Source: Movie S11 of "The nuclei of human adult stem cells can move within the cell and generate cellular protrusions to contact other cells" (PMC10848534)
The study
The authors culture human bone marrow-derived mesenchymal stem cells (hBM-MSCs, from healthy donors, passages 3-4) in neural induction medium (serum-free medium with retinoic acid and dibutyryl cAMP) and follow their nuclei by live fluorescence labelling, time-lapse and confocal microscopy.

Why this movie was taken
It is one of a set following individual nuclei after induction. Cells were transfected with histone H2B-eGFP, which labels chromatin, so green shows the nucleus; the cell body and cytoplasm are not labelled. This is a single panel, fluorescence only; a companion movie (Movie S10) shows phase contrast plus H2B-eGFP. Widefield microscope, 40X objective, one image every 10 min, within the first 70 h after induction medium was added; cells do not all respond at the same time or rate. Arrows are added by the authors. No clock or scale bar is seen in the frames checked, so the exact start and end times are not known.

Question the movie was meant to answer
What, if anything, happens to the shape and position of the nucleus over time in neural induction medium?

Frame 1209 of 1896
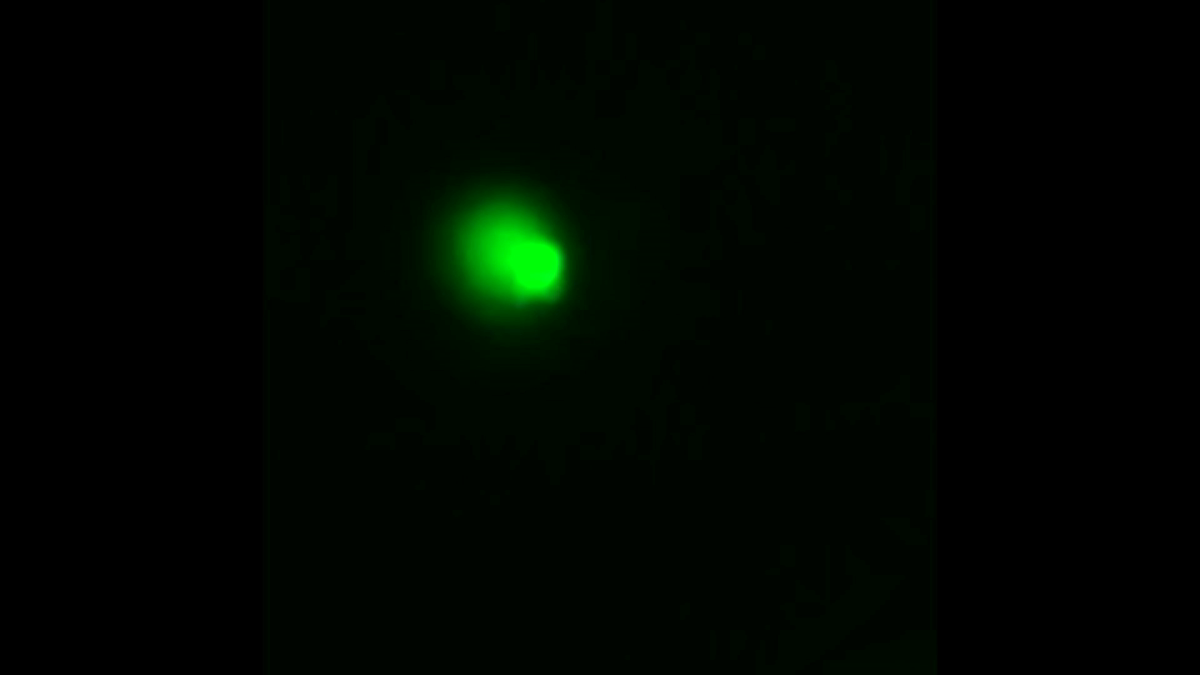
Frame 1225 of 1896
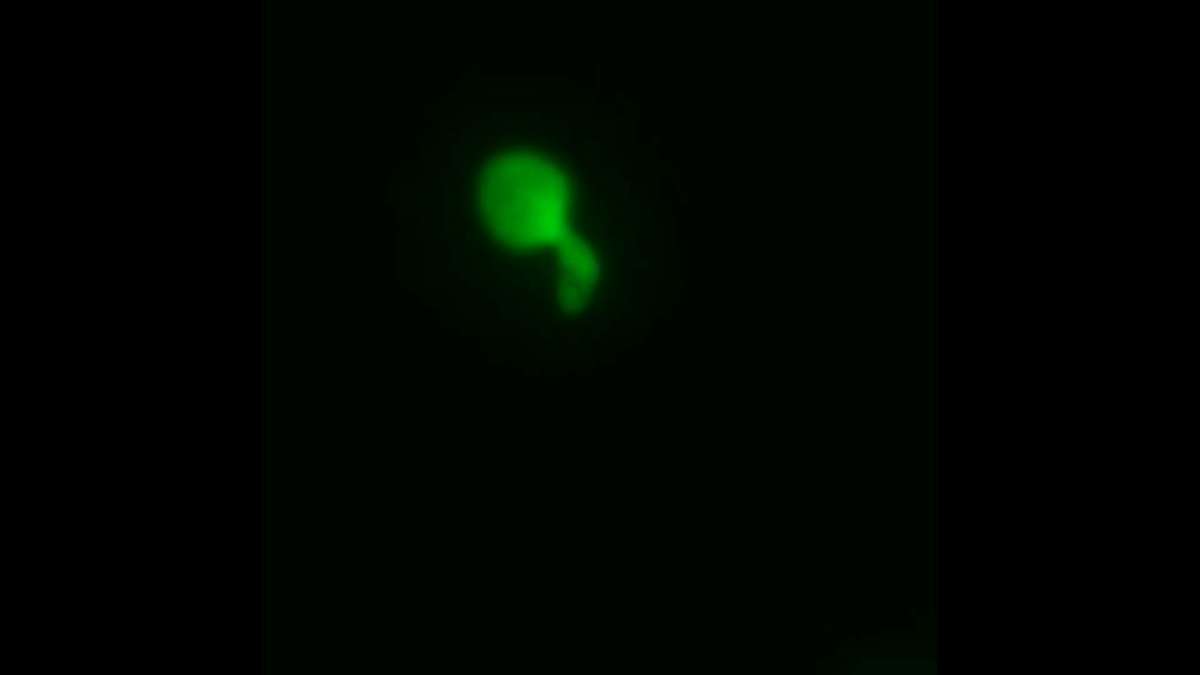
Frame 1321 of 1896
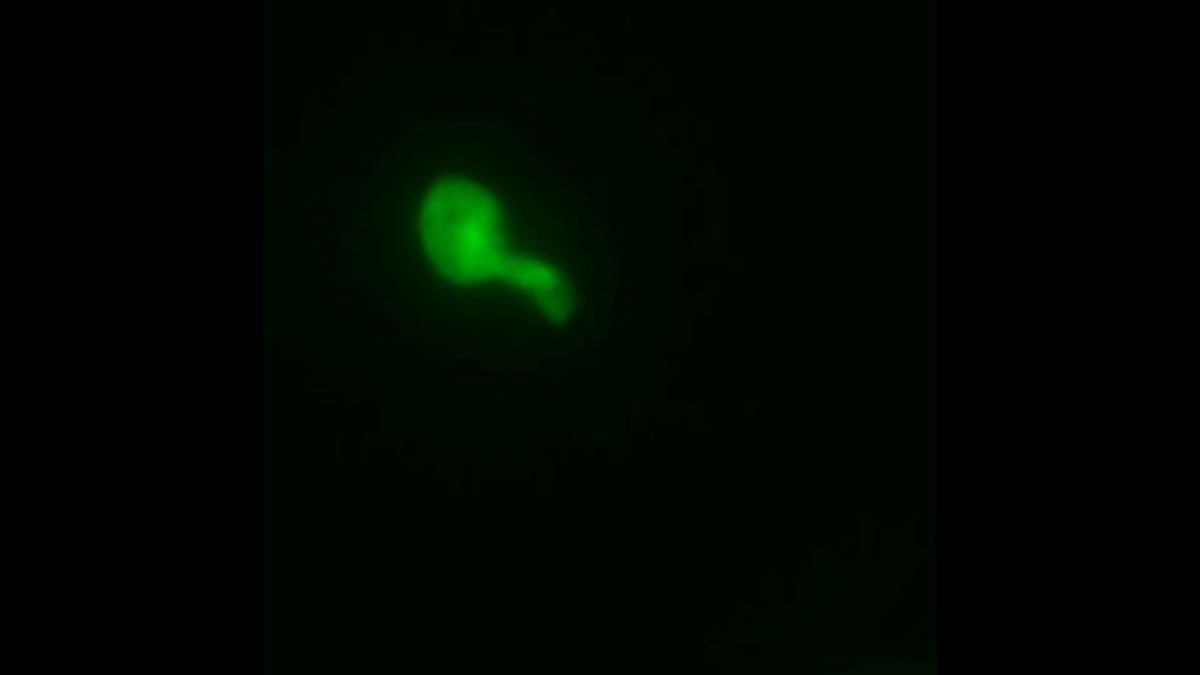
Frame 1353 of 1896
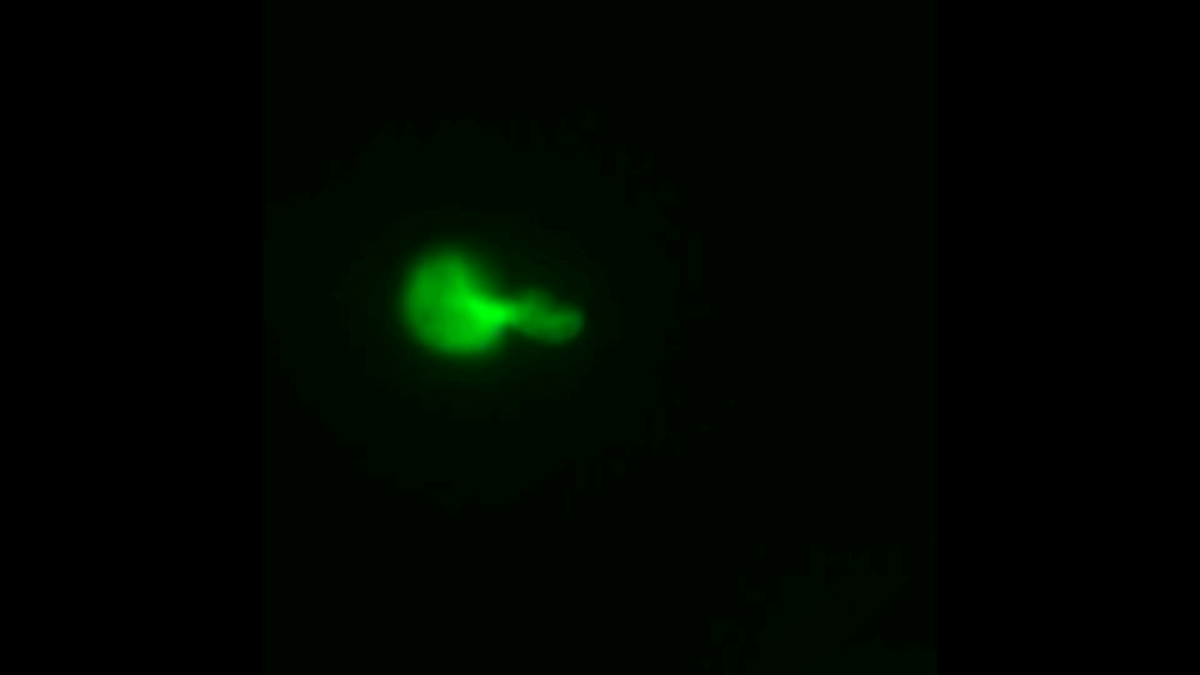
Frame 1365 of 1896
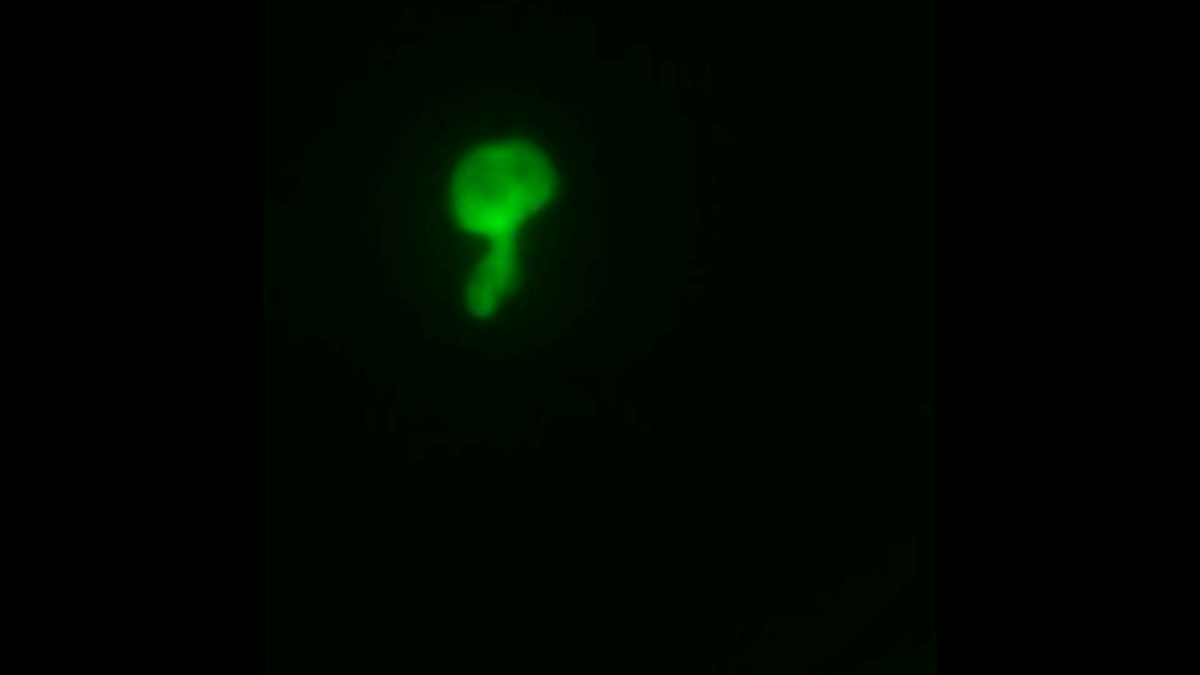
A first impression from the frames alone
An interphase nucleus becomes two unequal lobes joined by a thin, flexible chromatin bridge that lasts about 15 h without visible breakage. Seen: H2B signal stays continuous between the lobes whenever the neck is resolved (1225, 1321, 1403, 1673, 1825, 1889), while the neck bends, widens and narrows. The large lobe keeps mottled chromatin and dark gaps, with no chromosomes or fragments. Known: lobed nuclei are normal in granulocytes, and long thin bridges elsewhere often follow faulty mitosis. Here the bridge forms from a single nucleus without a visible mitosis. Inference: a pliant lamina plus a persistent local constriction could hold this state. It might be a stable lobed form, a stalled budding event, or a step that later reverses.

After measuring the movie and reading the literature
A stem cell nucleus grows a lasting tail
In one human stem cell kept in nerve-inducing medium, the single nucleus rounds up and puts out a thick, flexible tail of chromatin that swings about for about 15 hours with no visible break; this is the 'tailed nucleus' the authors describe and picture from this same cell.

The marked nucleus starts as a flat oval, collapses to a crescent as the cell rounds, folds, and from frame 1225 shows a round head with a narrower tail. The first reader called this two unequal lobes joined by a thin chromatin bridge lasting about 15 h. Persistence and visible continuity hold in this one cell; 'thin bridge' and the start at 1187 do not.

What could not be tested comes first. No lamin, rupture or DNA-damage marker, z-stack, photobleaching or perturbation exists for this cell, so the envelope and the cause of the waist are unknown.

Each source image is held about eight frames, so 1225 to 1889 spans about 14.7 h. Fig. 5 gives about 16.7 h, and its clock differs from my count by about 2 h at onset. The nucleus did not split in 95 of 95 images; the tail was measurable in 82 of 89. The narrowest part was about 31 px against a 96 px head, with about nine tenths of the head's signal, and the end swelled about 1.3-fold. With the Fig. S4B bar the neck is roughly 3 um. The path lay inside a 40% mask, and the split test had no positive control, so a gap below resolution remains possible. Neck width had no trend, but tail share rose weakly (rho 0.33, p 0.0025), which focus and segmentation may or may not explain.

A missed mitosis is unlikely. The bright views at 1209-1221 are defocused, between a folded nucleus and the tail; signal does not halve; and the phase-contrast companion shows one cell outline without cleavage in the sampled frames. Of three independent induced cells, S14 and S12 show persistent lobes or tails, while S9's tail shrinks. The control nucleus in S1 stays oval for about 20 h, but does not separate induction from rounding or serum withdrawal.

The source paper reports this. Movie S11 is cited for tailed nuclei formed by two sequences; Fig. 5 shows this sequence, Fig. S4B the tilting tail. Confocal views of other, fixed cells show continuous bodies lined by lamin A/C. Figs 1, 4, 7, 8 and S1-S3 were not opened. The group's 2022 paper reported lobed nuclei with nucleoplasmic bridges, no division or fusion, and some unconnected lobes. Stalked buds in a cancer line have thin stalks and broken lamina.

What is left is a neck width and a tail share of about a fifth, from one cell with nonlinear display. The finding is real but is the paper's own result.

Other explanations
1) Missed mitosis or failed cytokinesis: about 3%. Condensed-looking images at 1209-1221 (about 20 min) are defocused end-on views between folded chromatin and the tail; no cleavage in sampled S10 frames; signal does not halve. The group's 2022 paper reports no proliferation.
2) Two overlapping nuclei or fusion: about 1%. One nucleus followed from frame 1; no fusion seen. No 3D imaging of this cell.
3) Herniation through a lamina break, as in PMC3206950: about 5%. Here the neck is about a third of head width and nearly as bright, unlike a thin stalk, but lamin was not imaged in this cell.
4) Stress: frank apoptosis unlikely (<5%), since no fragments appear in about 15 h. Shape change caused by serum-free medium and rounding rather than neural fate is not excluded. S10 shows bleb-like bodies beside the cell, and the S1 control both stays flat and is in other medium, so it cannot separate rounding from induction.
5) Projection and focus: explain part of the apparent widening, narrowing and brightness of the neck, not the tail itself.

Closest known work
Nearest: PMC10848534 (source, opened): same cell, same event, called a tailed nucleus. Left as new: only numbers from one cell (neck width, tail share).
PMC9712539 (same group, 2022; passages opened): H2B-GFP hBM-MSCs form lobed nuclei connected by nucleoplasmic bridges without division or fusion; also thin strands and unconnected lobes. Same phenomenon; it calls such cells binucleated, and the unconnected lobes show that some bridges may not persist.
PMC3206950 (passages opened): interphase buds on thin chromatin stalks in cytoplasmic blebs of a cancer line, lamin B1 negative. Differs in stalk and lamina break.
PMC5371643 (passages opened): review; neutrophil lobes joined by thin filaments with little or no chromatin, unlike this neck.
PMC11883270 (abstract only): nuclear blebs with about half the DNA density of the body.

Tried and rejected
First neck width from a distance-transform path sat at the head edge and mishandled end-on views; replaced by perpendicular full width at half maximum. Integrated intensity as DNA content dropped except for the coarse no-halving check. Rise in tail share as chromatin transfer: not supported, not excluded. Matching S10 to the main movie by centroid on a linear time base gave only r 0.53 and 0.36, which does not prove identity; it rests on matching field and shapes and on Fig. 5's paired panels. Image count and Fig. 5 clock differ by about 2 h at tail onset. Searches 32 and 33 gave no closer case. Not run: a positive control for the split test, neck measurement in S9, S12 or S14.

